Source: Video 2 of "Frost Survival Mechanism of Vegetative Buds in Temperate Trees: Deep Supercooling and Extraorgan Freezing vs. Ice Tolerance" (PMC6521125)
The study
The authors collected twigs of 37 temperate woody species in midwinter in the Inn Valley, Austria, and used infrared video thermography and other methods to study freezing in and around overwintering vegetative buds.

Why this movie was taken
It is the example for Norway maple (Acer platanoides); species assigned from the file number and text, as the frames carry no labels. A twig piece about 3 cm long with a terminal bud was cut lengthwise, laid with the cut face towards the infrared camera and cooled at about 4 K/h. Ice-nucleating bacteria were applied by a wet yarn at a cut in the stem. The stem is at the bottom, the bud above it. Single greyscale panel: images are normally differential, with the thermal image from just before freezing subtracted, so brighter should mean warmer than that reference; freezing water releases heat. No dyes. Recorded at 15 images per second; playback speed, clock and scale are not given.

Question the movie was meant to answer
Where and when does heat release appear in the cut twig and bud, and how does it spread?

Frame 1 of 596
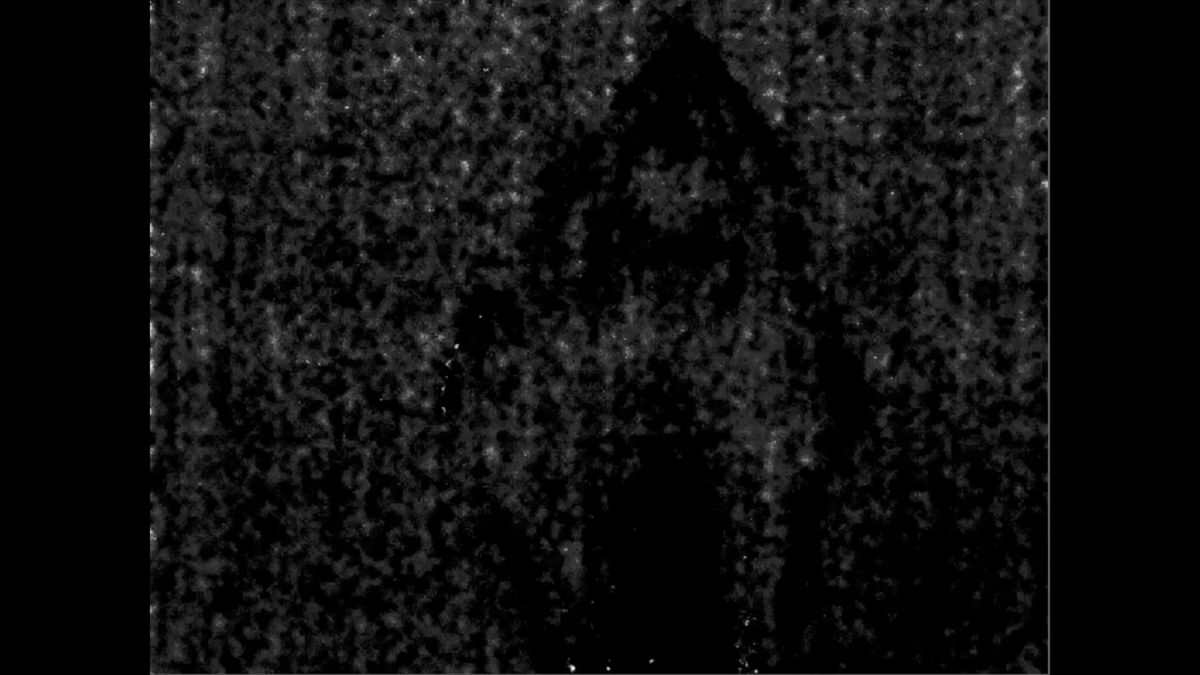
The twig and its terminal bud appear to be still supercooled: their water is liquid below its melting point, and no tissue is yet releasing freezing heat. The cut face shows only mottled, noise-level signal. The bud's pointed scale outline and a broad central column in the stem, probably pith, are darker than the rest, so they are at or slightly below their reference temperature, as expected in tissue still losing heat to the chamber. The faint patch inside the bud and the weak strips flanking the column are too close to noise to call freezing, and the few bright specks near the cut base don't form a tissue pattern.

In an overwintering maple, the stem carries bark, a ring of water-conducting xylem and central pith; above it, overlapping scales enclose the preformed shoot and its meristem. In other woody plants, ice spreads fast through xylem vessels, while living cells survive by losing water to extracellular ice or by supercooling behind a barrier at the bud base. Here bacterial ice-nucleating proteins at the stem cut should template ice at mild subzero temperature. The experiment asks which stem tissue freezes first, and whether ice crosses into the bud, stops beneath it, or reaches its scales separately.

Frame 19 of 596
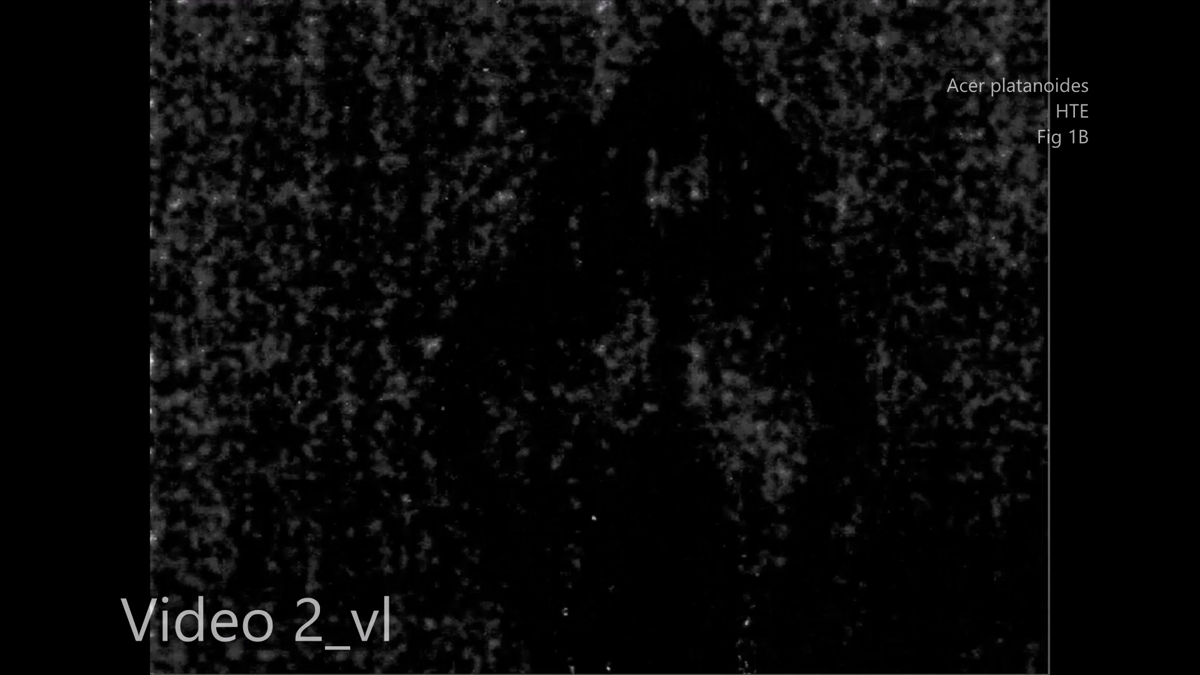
The twig and bud are still supercooled and still losing heat, with no sign yet of ice spreading from the nucleated cut. By the end of this interval the bud scales, outer stem and central pith column have merged into a more continuous dark silhouette, which fits tissue drifting further below its reference temperature. Part of that is uncertain, because the background dims too and the whole field flickers.

The patch inside the bud and the zone beneath it, flanking the top of the pith, mostly keep returning in the same places, so they are probably not just noise, as I first suggested. They neither brighten steadily nor spread, so they more likely mark tissue cooling slightly more slowly, perhaps because it is bulkier or wetter, than freezing.

The caption confirms Norway maple, and "HTE" presumably means high-temperature exotherm: the heat released when, in other woody plants, water outside the living cells freezes. That event has not begun here.

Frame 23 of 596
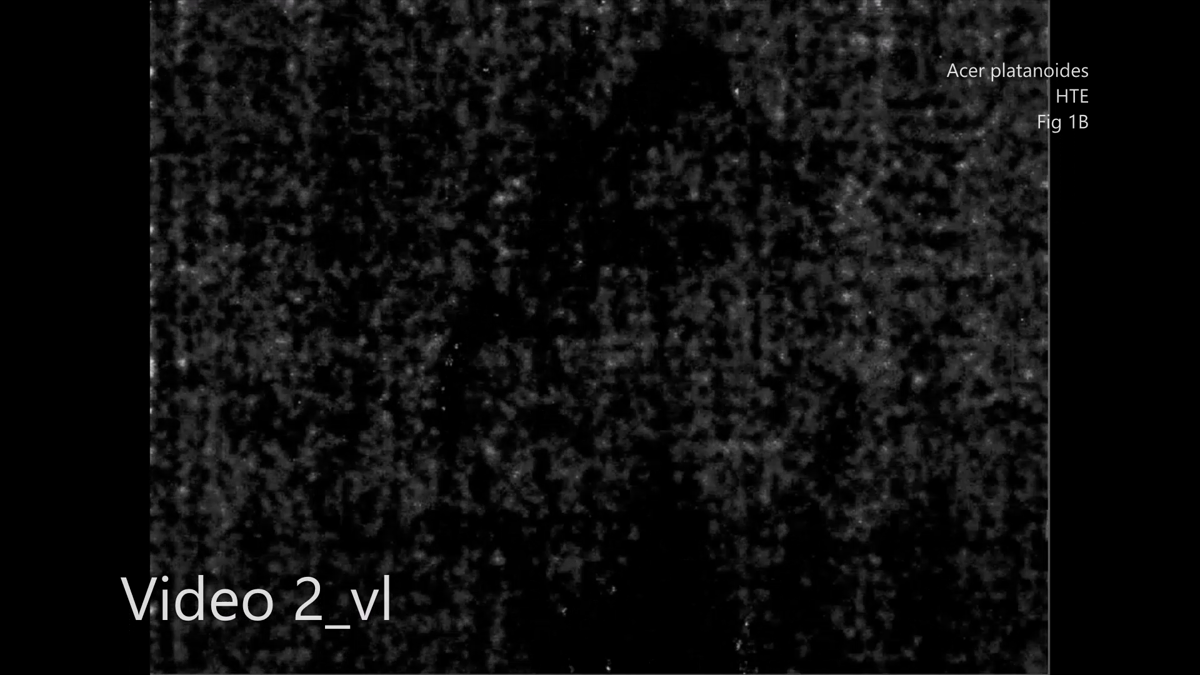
The twig and bud still show no freezing: no tissue has released heat that stands out from its surroundings. The cut face does read slightly warmer by the end of this interval, but so does the empty background beside the bud, and it happens almost at once between neighbouring frames. Ice growing in the twig would warm the tissue first, most likely from the nucleated stem cut upward. Here the pith in the lower stem stays among the darkest regions, so a shift in the camera's baseline explains the change better.

That weakens my earlier reading that the darkening silhouette showed tissue steadily cooling, since much of that contrast has now vanished faster than a bulky twig could plausibly rewarm. What persists is the darker bud tip, part of the scale margin and the lower pith, which probably still sit slightly below their reference temperature. The patches inside and beneath the bud now barely stand out, so they give no evidence of freezing there.

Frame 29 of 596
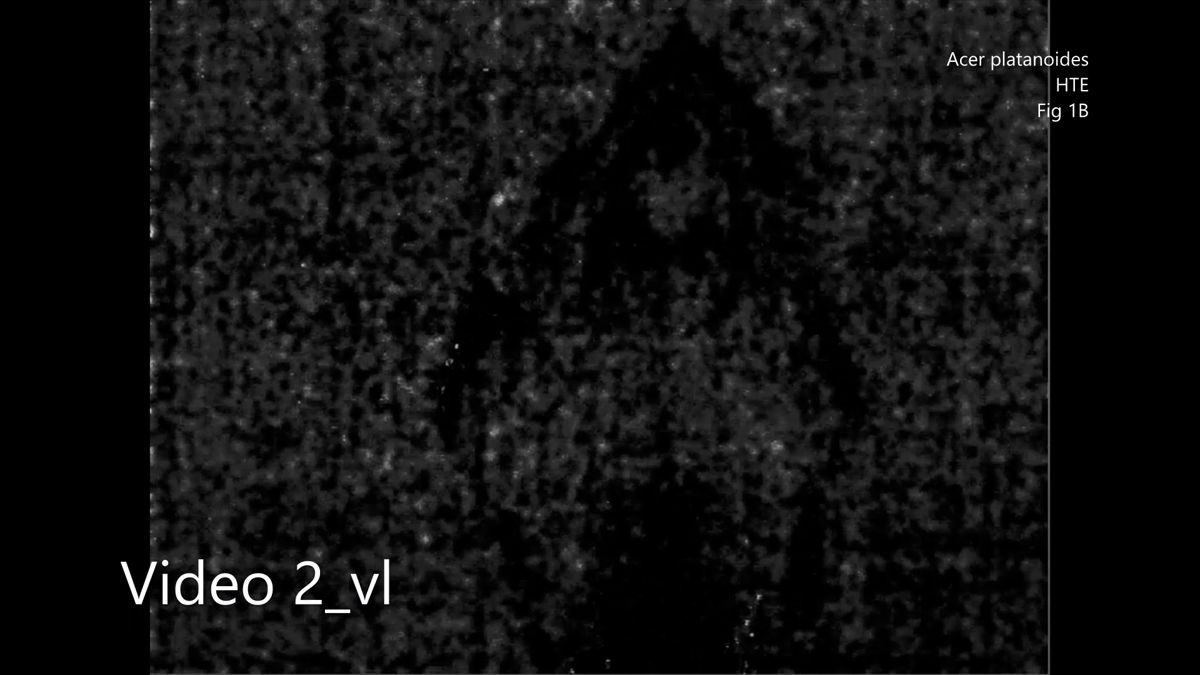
The twig and bud remain supercooled, with no tissue releasing freezing heat. The bud scales and outer flanks now stand out as a darker outline while the empty background gets slightly brighter, so a baseline shift alone cannot explain the contrast. The tissue at the surface is probably below its reference temperature because thin scales and exposed edges lose heat fastest. A slight sideways movement after the reference image is less likely, since both flanks darken.

The patch inside the bud, roughly where the preformed shoot should lie, stands out again, and the tissue beneath the bud matches the background. This revives the idea, which I discounted last time, that the bulkier interior cools more slowly than the scales. Neither region rises above background, and the lower pith near the nucleated cut stays dark, so nothing suggests ice entering from the stem. The differences remain close to the flicker, so this cooling pattern is tentative.

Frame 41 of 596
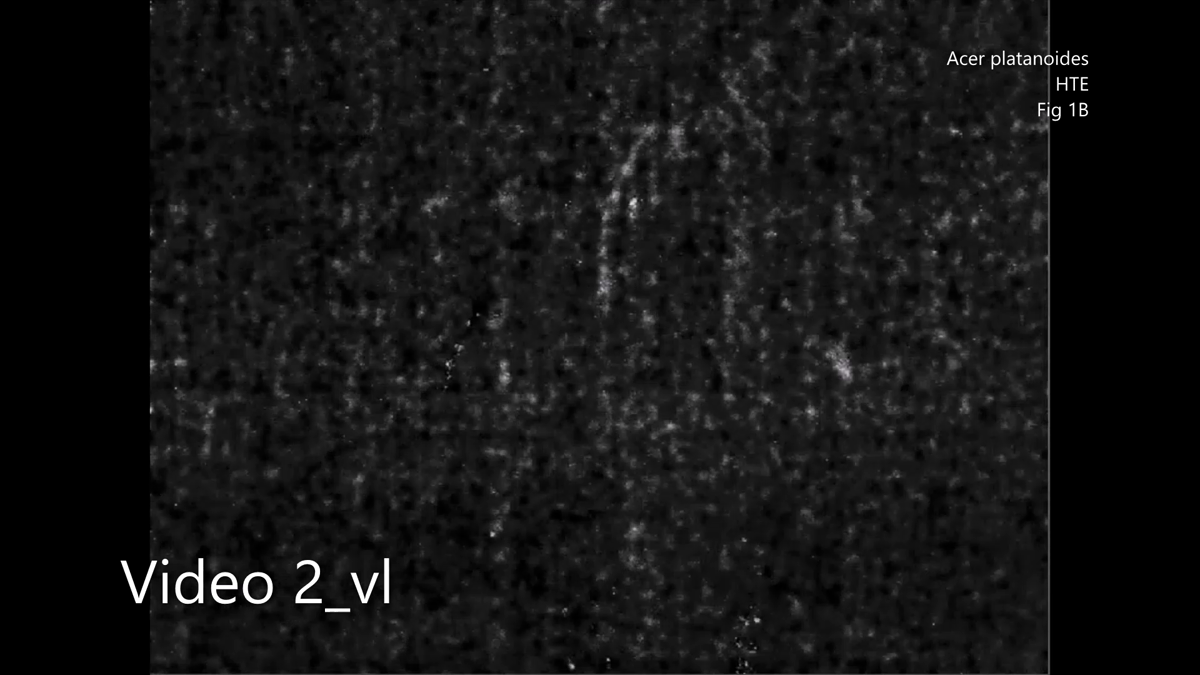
The twig probably still holds supercooled water, although its scales now give the first signal that follows an anatomical shape. The scales, outer stem and lower pith first became more sharply dark, then lost that contrast within a few frames. Now a thin arc along one scale of the bud, with a fainter partner opposite, and a patch on the stem's shoulder read slightly warm.

Freezing inside a scale could do this, but these warm sites lie on or near surfaces that were dark moments ago. More likely, thin scales and low-water pith hold little heat and follow small swings in chamber air temperature, while the wetter shoot and node lag behind. That would explain why the contrast comes and goes, and corrects my account based on exposed edges alone, since the pith is internal. A changed reference image or slight movement remains possible. The weak strip beside the pith doesn't advance upward from the nucleated cut, so ice in the xylem isn't established.

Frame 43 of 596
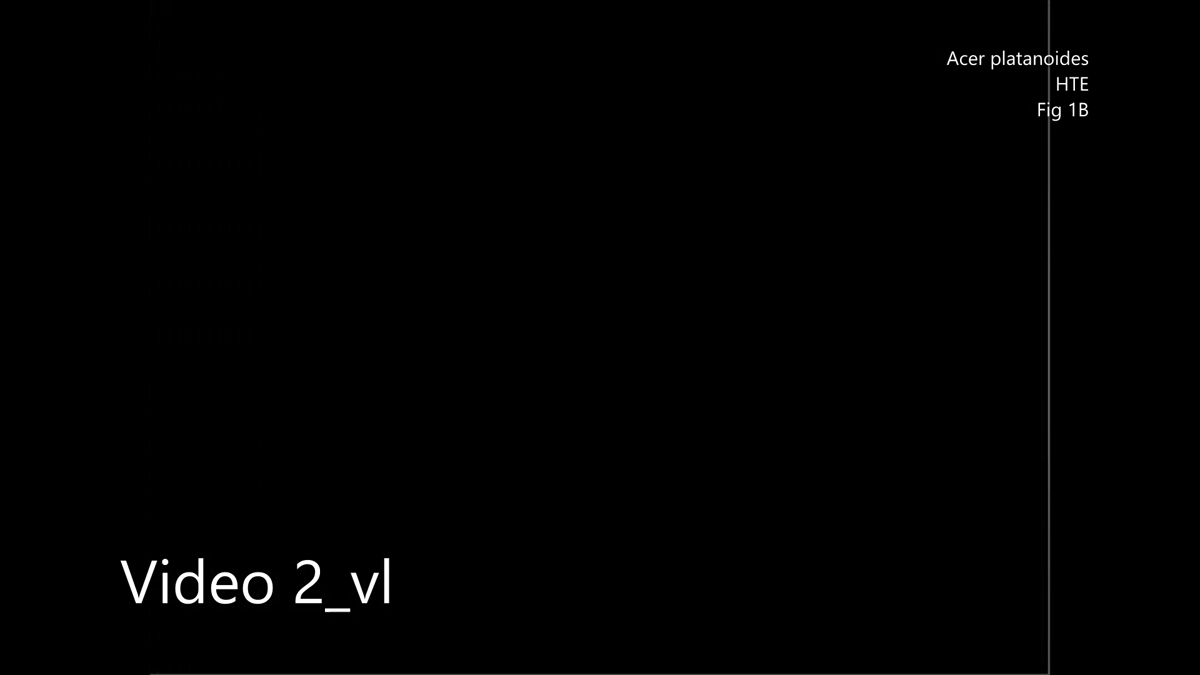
The twig and bud can't have changed state here: the arc along the scale, the patch on the stem shoulder and the noise of the empty background all vanish together between neighbouring frames. Wet tissue cannot lose or gain heat that fast, and no freezing process would silence the background too. Most likely a new reference image was taken, so this frame is subtracted from itself and every tissue reads zero; a blank frame or changed display range is also possible.

If it is a reset, the twig's present temperature becomes the new baseline. That would fit a reference taken just before freezing, with the tissue probably still supercooled. Any slight warmth in the scale would now be hidden in that baseline, so its disappearance neither supports nor rules out local freezing. My earlier readings of slow cooling and air-temperature swings also become less secure, since they may have been measured against a different reference.

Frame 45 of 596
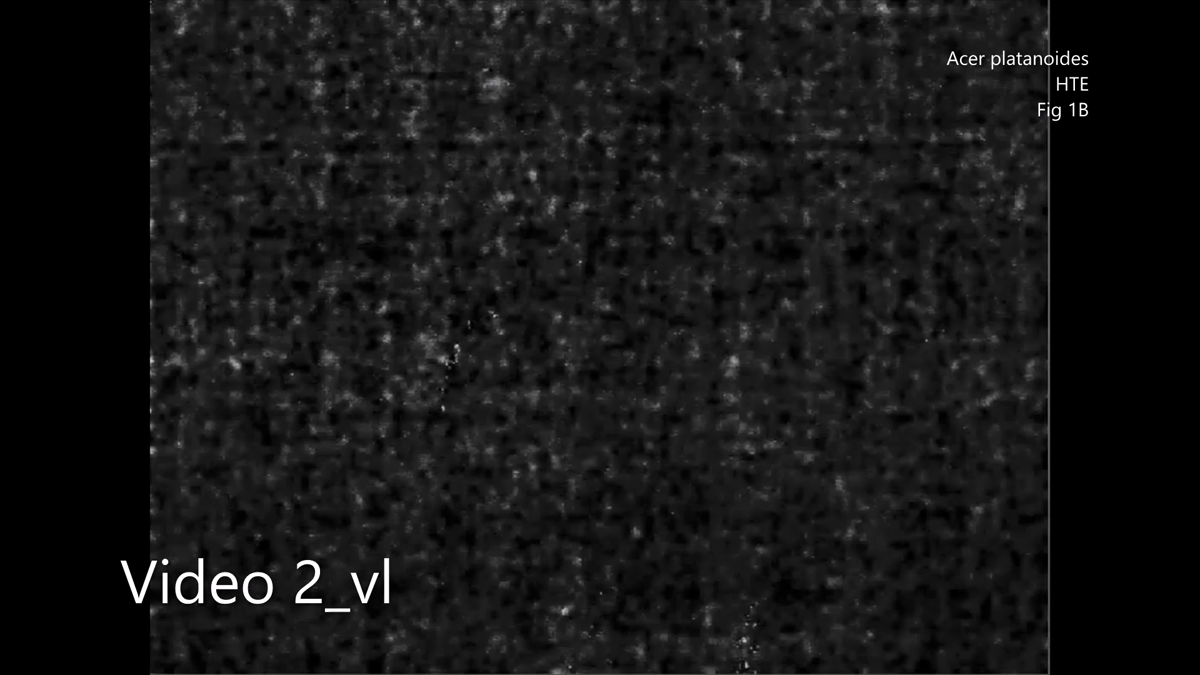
The twig and bud are at their new reference temperature throughout and show no freezing. Noise has returned, but the scale outline, pith column and warm scale arc have not, so bud, stem and empty background can't be told apart. A single blank frame would have brought the old silhouette back along with the noise, so this strengthens the case that the reference image was renewed.

The uniformity doesn't mean that scales, shoot and pith share one temperature, only that none has changed detectably since the reset. At 4 K/h, tissue cools by about a thousandth of a degree per second, so slow cooling should stay hidden for now, whereas ice forming in supercooled sap should stand out quickly. The tissue is therefore probably still supercooled, although ice already present at the reset would be hidden too. The specks near the nucleated cut resemble those seen at the start and don't spread, so they are probably detector noise rather than ice entering the xylem.

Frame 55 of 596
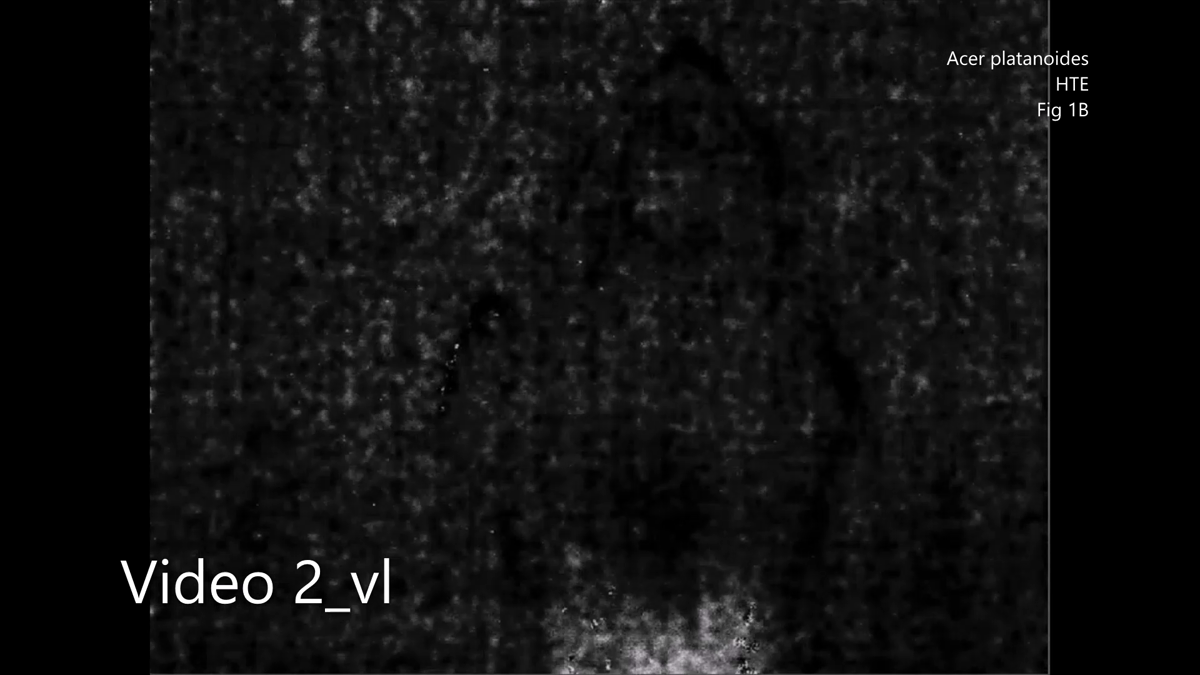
Freezing has probably begun at the stem base: tissue there is now releasing heat, as expected if ice entered from the nucleated cut. Unlike the earlier flicker, this warmth keeps strengthening and extends a short way upward, while the rest of the twig shows no such rise. It stays inside the outer stem margins and reaches slightly higher on either side of the still-dark pith, especially on one side. That fits ice leading in the xylem, whose vessels offer continuous water columns, with heat then conducting into the pith. Water freezing in the yarn or at the cut surface could also warm the base, so a xylem front needs further upward travel to confirm it.

The bud shows no exotherm. Its scales, the outer stem and the pith darkened again within a few frames and then partly faded, too fast for the chamber's programmed cooling, so my expectation that cooling would stay hidden was wrong; small air-temperature swings or baseline changes are likelier.

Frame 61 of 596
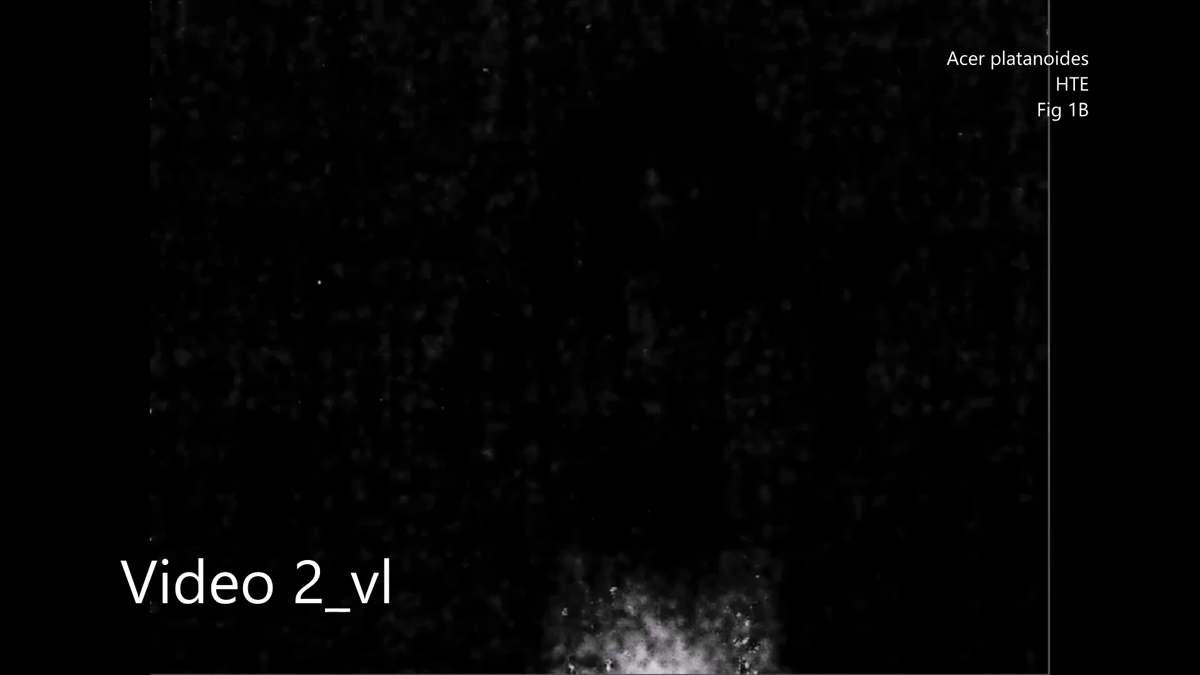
The stem base is still releasing heat, but the freezing zone isn't yet climbing the twig. Warmth is now strongest in the middle of the base, in line with the pith, and fades upward and toward the flanks in a dome, while its faint upper limit stays about where it was. The surrounding field dims over the same frames, probably through a baseline or display shift, so the warm tissue holding its brightness makes freezing more secure.

This central dome weakens my reading of ice leading in the xylem on either side of the pith. Water freezing in the yarn or at the wet cut, with heat conducting into nearby tissue, now fits at least as well. Ice may also have started in the xylem and warmed the pith from both sides, but a running xylem front should lengthen along the stem.

The bud shows no exotherm: the faint patches inside it and beside the upper pith recur at old sites and stay near noise, so its tissues are probably still supercooled.

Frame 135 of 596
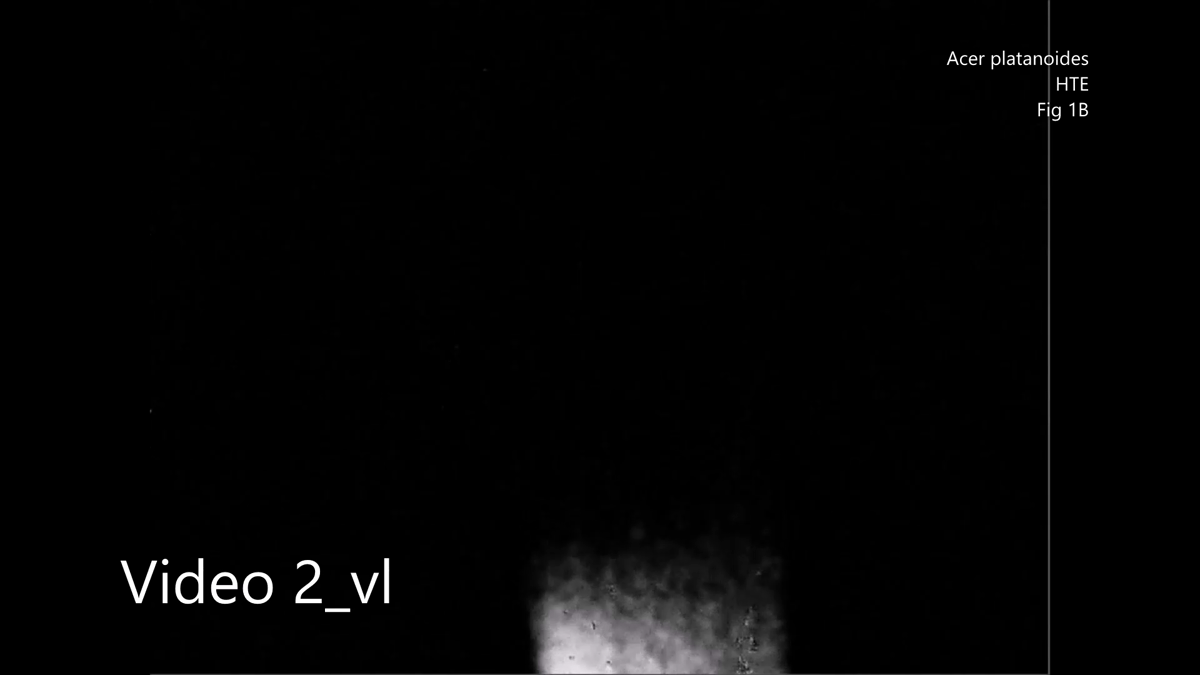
Freezing at the stem base has intensified, and the strongest heat release has moved from the middle to one outer side. Warmth first filled the stem's width around the central dome; then tissue at one flank brightened from the cut upward and overtook the centre. Heat conducting outward from the pith would weaken toward the edge, so this flank probably has its own freezing water, in xylem or bark. The outline is too blurred to say which, and water freezing in the yarn or at the cut edge remains possible.

This weakens my central-dome reading, since the middle was only the first place to warm visibly. The upper limit has risen little and stays diffuse, as expected of heat conducting ahead of ice, so no fast xylem run is evident.

The bud shows no exotherm. Background noise has also faded, probably because the display range widened, so the base may be warming more than its brightness suggests, and faint bud warming could be hidden.

